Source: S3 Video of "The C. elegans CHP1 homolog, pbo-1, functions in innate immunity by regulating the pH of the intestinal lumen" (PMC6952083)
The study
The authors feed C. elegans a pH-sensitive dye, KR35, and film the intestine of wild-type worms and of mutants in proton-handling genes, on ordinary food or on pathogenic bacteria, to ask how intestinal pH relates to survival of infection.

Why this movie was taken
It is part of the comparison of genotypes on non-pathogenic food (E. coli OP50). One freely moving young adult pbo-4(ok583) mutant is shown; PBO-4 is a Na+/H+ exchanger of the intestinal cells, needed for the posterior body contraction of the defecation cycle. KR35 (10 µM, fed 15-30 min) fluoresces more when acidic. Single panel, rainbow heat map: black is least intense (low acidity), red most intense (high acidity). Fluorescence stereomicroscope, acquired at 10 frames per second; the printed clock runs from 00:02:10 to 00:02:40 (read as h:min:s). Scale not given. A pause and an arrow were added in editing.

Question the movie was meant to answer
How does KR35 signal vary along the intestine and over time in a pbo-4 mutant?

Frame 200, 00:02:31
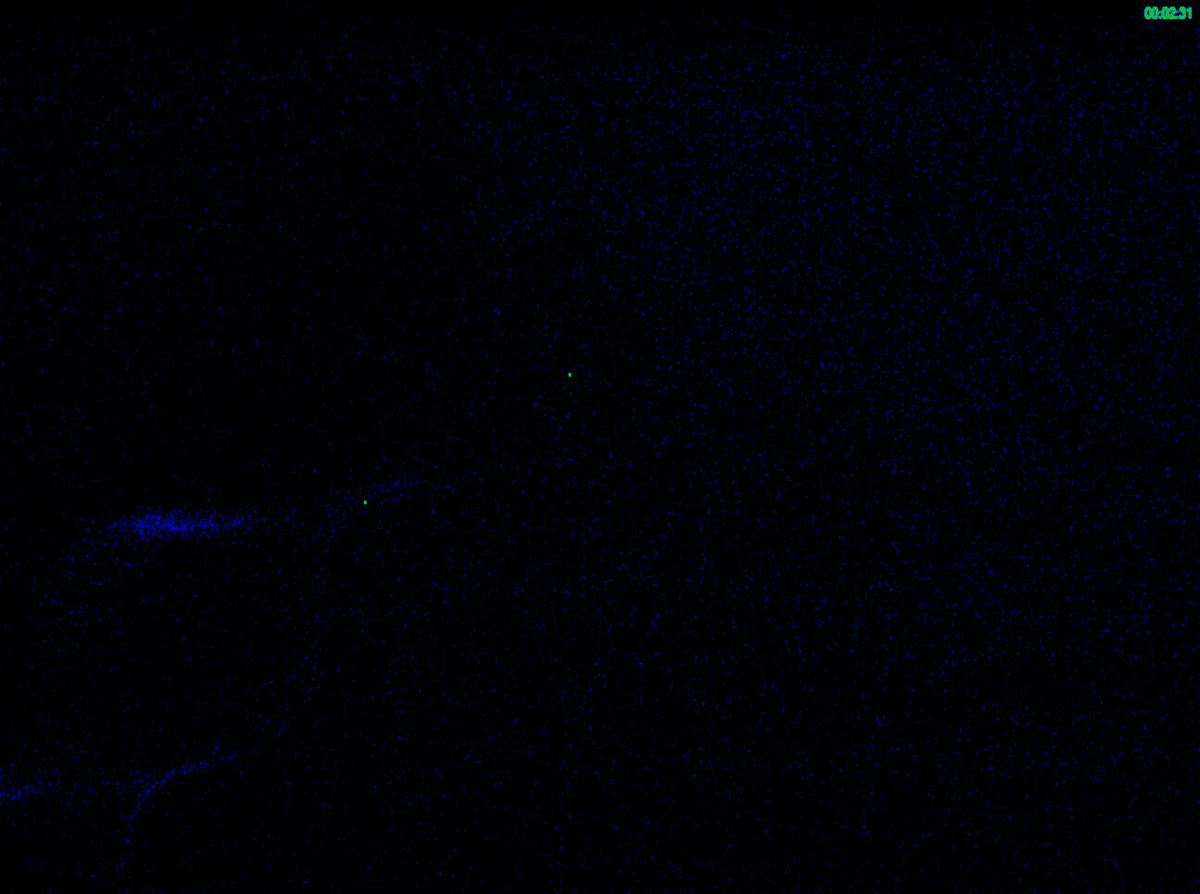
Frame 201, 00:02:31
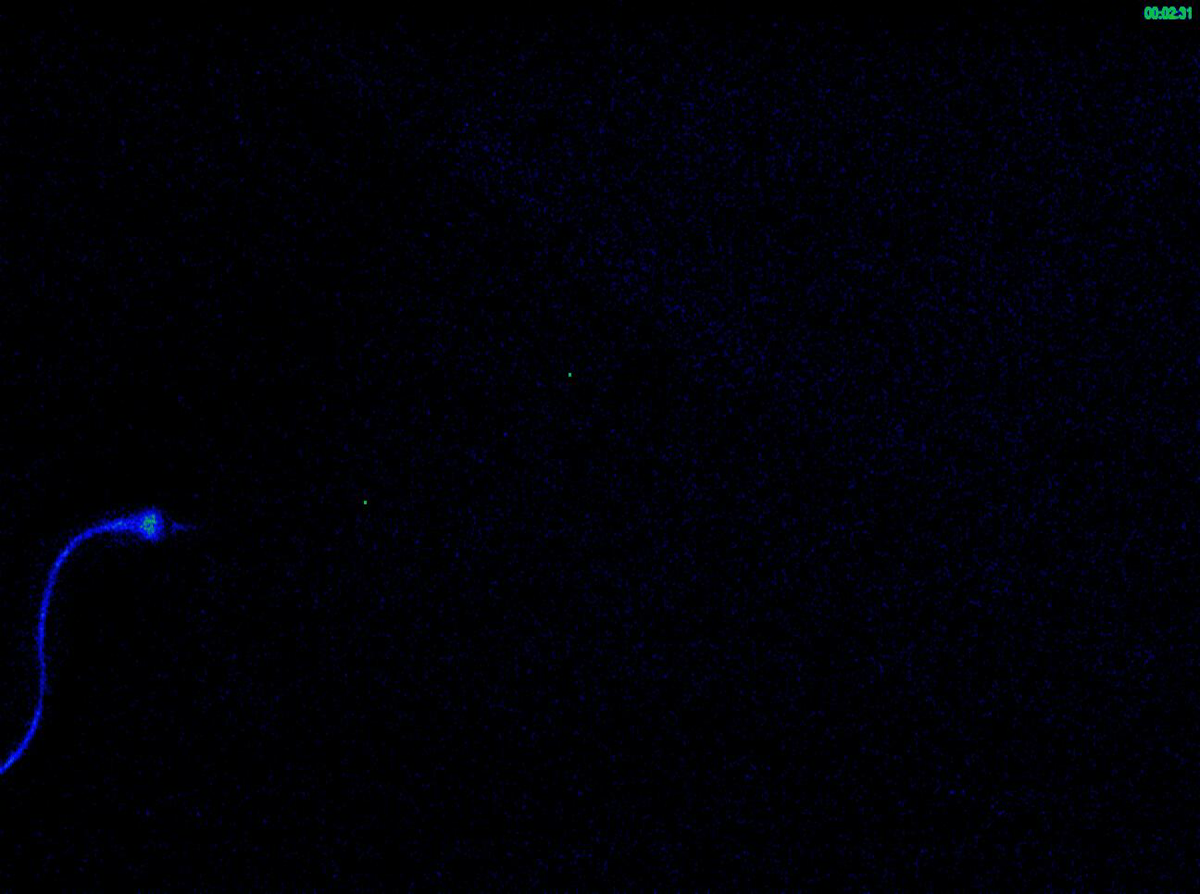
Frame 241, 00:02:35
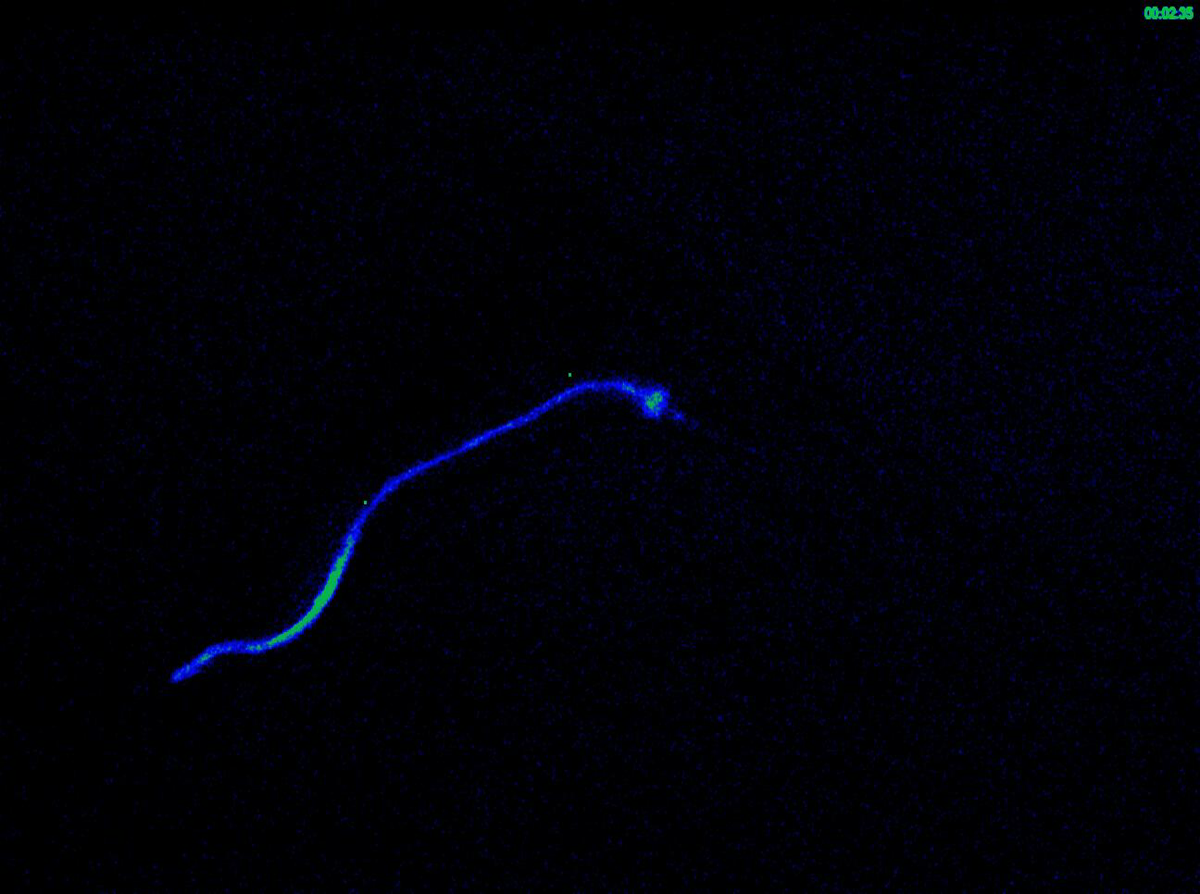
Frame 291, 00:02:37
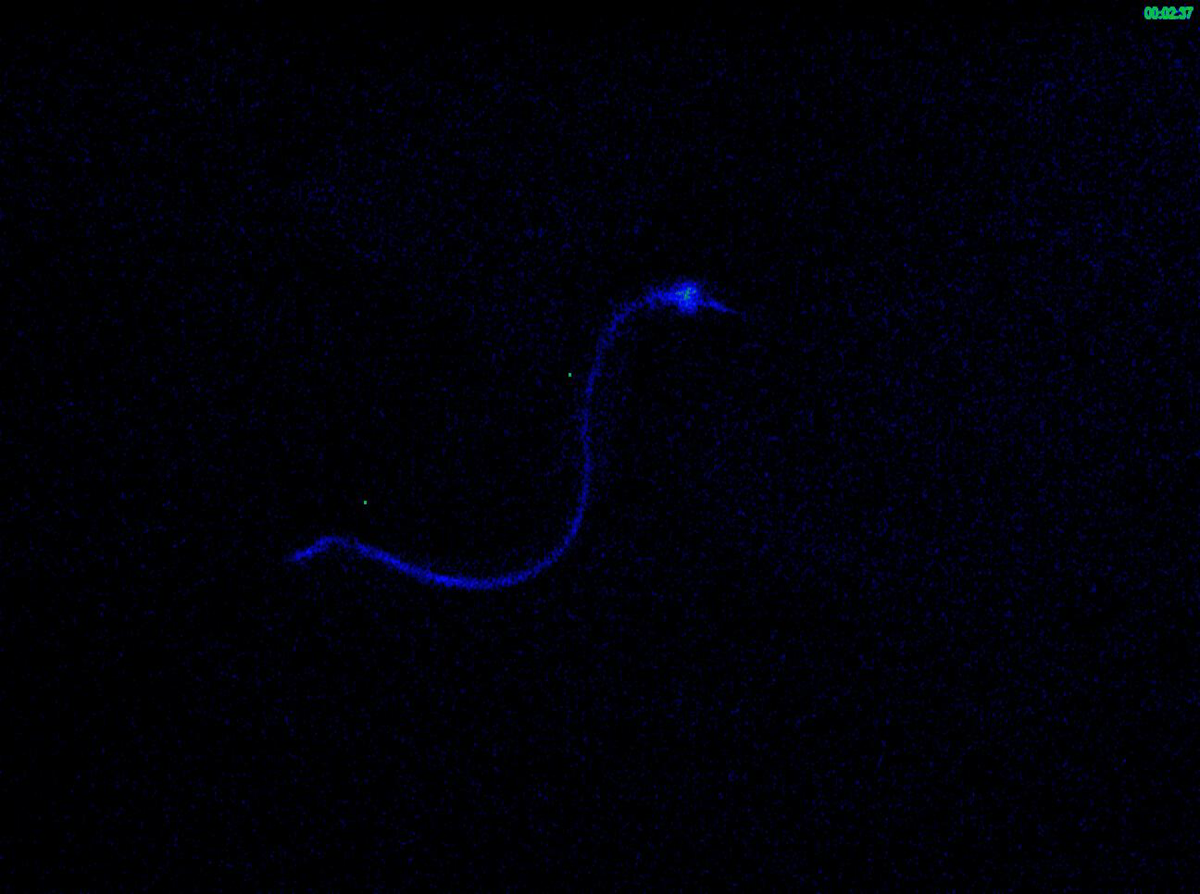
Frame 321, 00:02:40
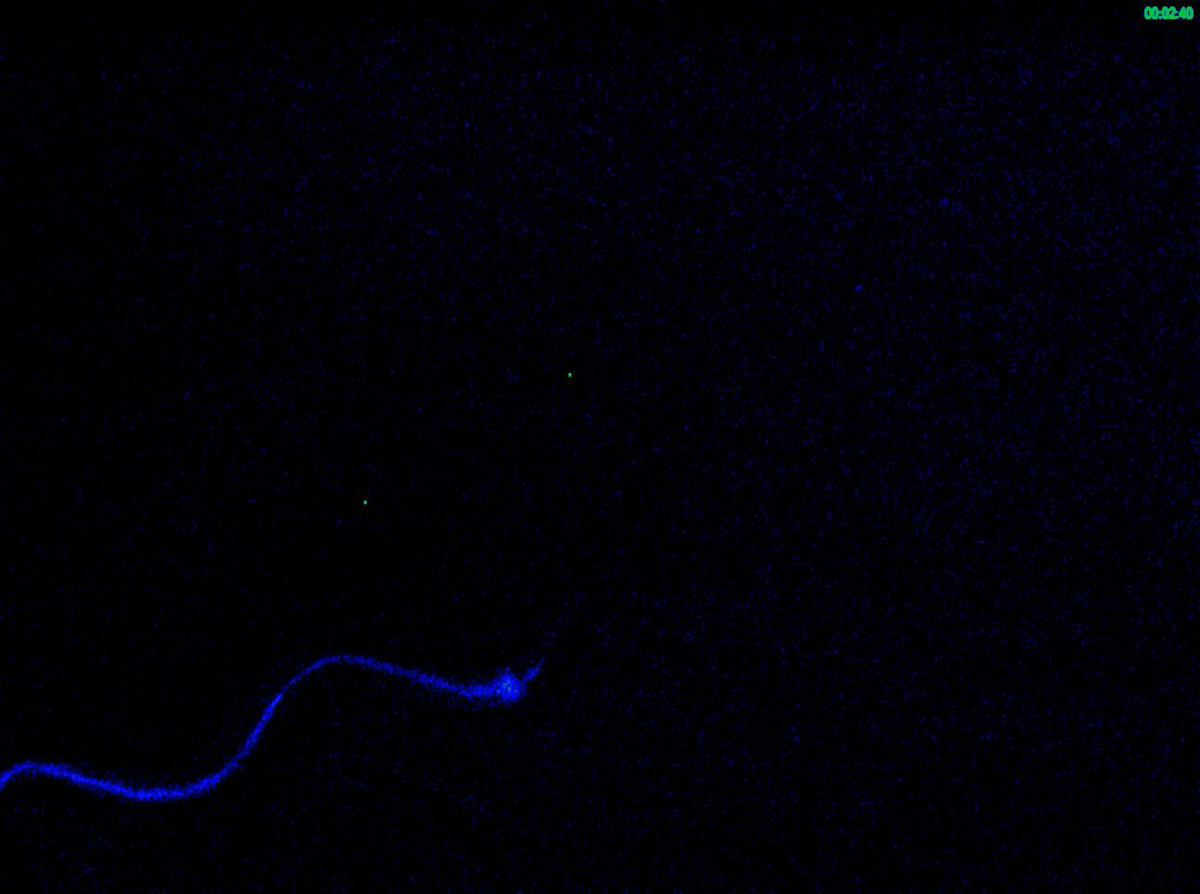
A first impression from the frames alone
Posterior acid loss occurs without anterior acid gain. Seen: the posterior stretch is solidly moderate at frame 241, shorter and weaker at 247, and low by 257, while the pocket never brightens and no front crosses the midgut. The posterior signal stays low when the body is sharp, so this is not the tenth-of-a-second smear seen earlier. Known: in wild type, KR35 shows a brief acidic transition reaching the anterior lumen each cycle. Inference: posterior proton uptake can still be triggered without PBO-4, while anterior proton delivery or release needs it. KR35 is dark at milder pH, so a weak anterior change could be missed. Only one event in one animal is shown.

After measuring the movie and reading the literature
Mutant gut's rear dims, front never clearly brightens
In one worm lacking the PBO-4 proton exchanger, the acid signal in the rear gut faded within about two seconds but the front did not clearly light up as it does in a normal worm; the paper already states the missing front signal, and its Figure 1 shows the loss at the rear.

Not tested here: the mechanism. Nothing in these files separates a pH change from movement of gut contents, or says where in the cell PBO-4 acts. The main claim rests on one event in one pbo-4 animal.

In wild-type worms the gut lumen is most acidic at the rear. About every 50 seconds that acidity fades there and appears at the front for a few seconds, the event the authors call the MAT. The question was whether a pbo-4 mutant, lacking a sodium-proton exchanger, loses the rear acidity without gaining it at the front.

In this animal it does. I converted the heat map to a monotone index and integrated it along the gut. The posterior signal fell to about a third of its level between frames 242 and 258, roughly 1.6 seconds, stayed low through frame 292 and had partly returned by frames 306-314. The pocket behind the pharynx did not rise above its earlier range. It did go up by 21% as the fall began, which is within earlier fluctuation, then settled near 0.85 and dipped further. No front crossed the midgut. The midgut also roughly halved, so the change is not purely posterior. Smear, lamp change and bleaching are unlikely, because integrated signal fell, length held, the pocket was retained and the posterior recovered; focus was tested only weakly. Frames 260-290 are one repeated frame.

The same measurement finds the anterior rise in wild type: pocket 635 to 4268 while the posterior falls 2079 to 195, with signal advancing forward. That animal's front also brightened once earlier, with only partial posterior loss. In a dimmer wild-type animal on E. faecalis the rise is visible by eye. The pbo-1;pbo-4 double mutant resembles pbo-4: the posterior halves and the pocket does not gain, though frames 61-97 could not be measured. Sampled pbo-1 frames show no event.

The reader's interpretation is partly supported. A cycle event without a clear anterior gain fits the pixels and the text. Proton uptake by the cells is inference. A weak anterior change in the dye's dark range is possible, and another paper cites Oregon Green work with normal oscillations in pbo-4.

The finding is not new. The source paper says pbo-4 animals fail to acidify the anterior, cites an earlier missing MAT, and shows the dim posterior and unbrightened anterior in Fig 1. One small point is left: the arrowed frame is labelled a MAT, and 9 of 15 pbo-4 animals are counted as having them, yet this example shows no anterior maximum. How the other animals were scored is untested.

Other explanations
1. Contents or dye moved or were expelled rather than changing pH (about 0.25 as a substantial contributor). For: posterior, tail and midgut fall together with no gain elsewhere. Against: the posterior partly recovers about 1.5 s of real time after the trough with no visible influx from the front. Not excludable without a pH-insensitive co-dye. Expulsion itself was not scored.

2. A small anterior acid rise occurred but was missed (about 0.3), either above pH 5.5, where KR35 is dark (PMC9374441), or as the 21% pocket rise at frames 240-243. That paper also cites Oregon Green work reporting normal global oscillations in pbo-4. Against: the pocket is already fluorescent and dims afterwards, so sustained acidification there should have brightened it.

3. Focus, motion smear, exposure or bleaching (about 0.05). Against: integrated signal fell, length steady, pocket retained, recovery. Width and sharpness are not independent of brightness, so focus is not fully tested.

4. This animal is one of those without a clear MAT rather than typical of the genotype (about 0.2). Table 1 gives 9 of 15 with MATs; yet the authors present this clip as an example of a MAT.

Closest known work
- PMC6952083 (source, opened): same movie, strain and dye. Reports failed anterior acidification and shows the posterior loss in Fig 1. What is left as new is only the time course and the midgut dimming, from one animal.
- PMC9374441 (Kaulich 2022, opened, passages read): says KR35 shows an anterior acidification defect in pbo-4 while Oregon Green showed normal global oscillations; calls the point controversial; notes apical PBO-4 and unaffected calcium oscillations. No measurement of this event in the passages read.
- Bender 2013 (KR35) and Pfeiffer 2008 (Oregon Green): not found by search, not opened, known only through the two papers above. A PMC id recalled from memory was not in the collection.

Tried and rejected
- First midline pass: mask threshold too high for dim frames of S3 and S4, which were cut short; redone with lower thresholds. S4 frames 61-97 still could not be measured.
- First full S3 run printed nothing.
- Global dimming and smear tested and rejected; focus tested only partly.
- Frames 261-290 excluded as copies of 260.
- A forward-moving front was looked for in S3 and not seen; the same view shows it in wild type.
- S2 and S5 were judged by eye only.

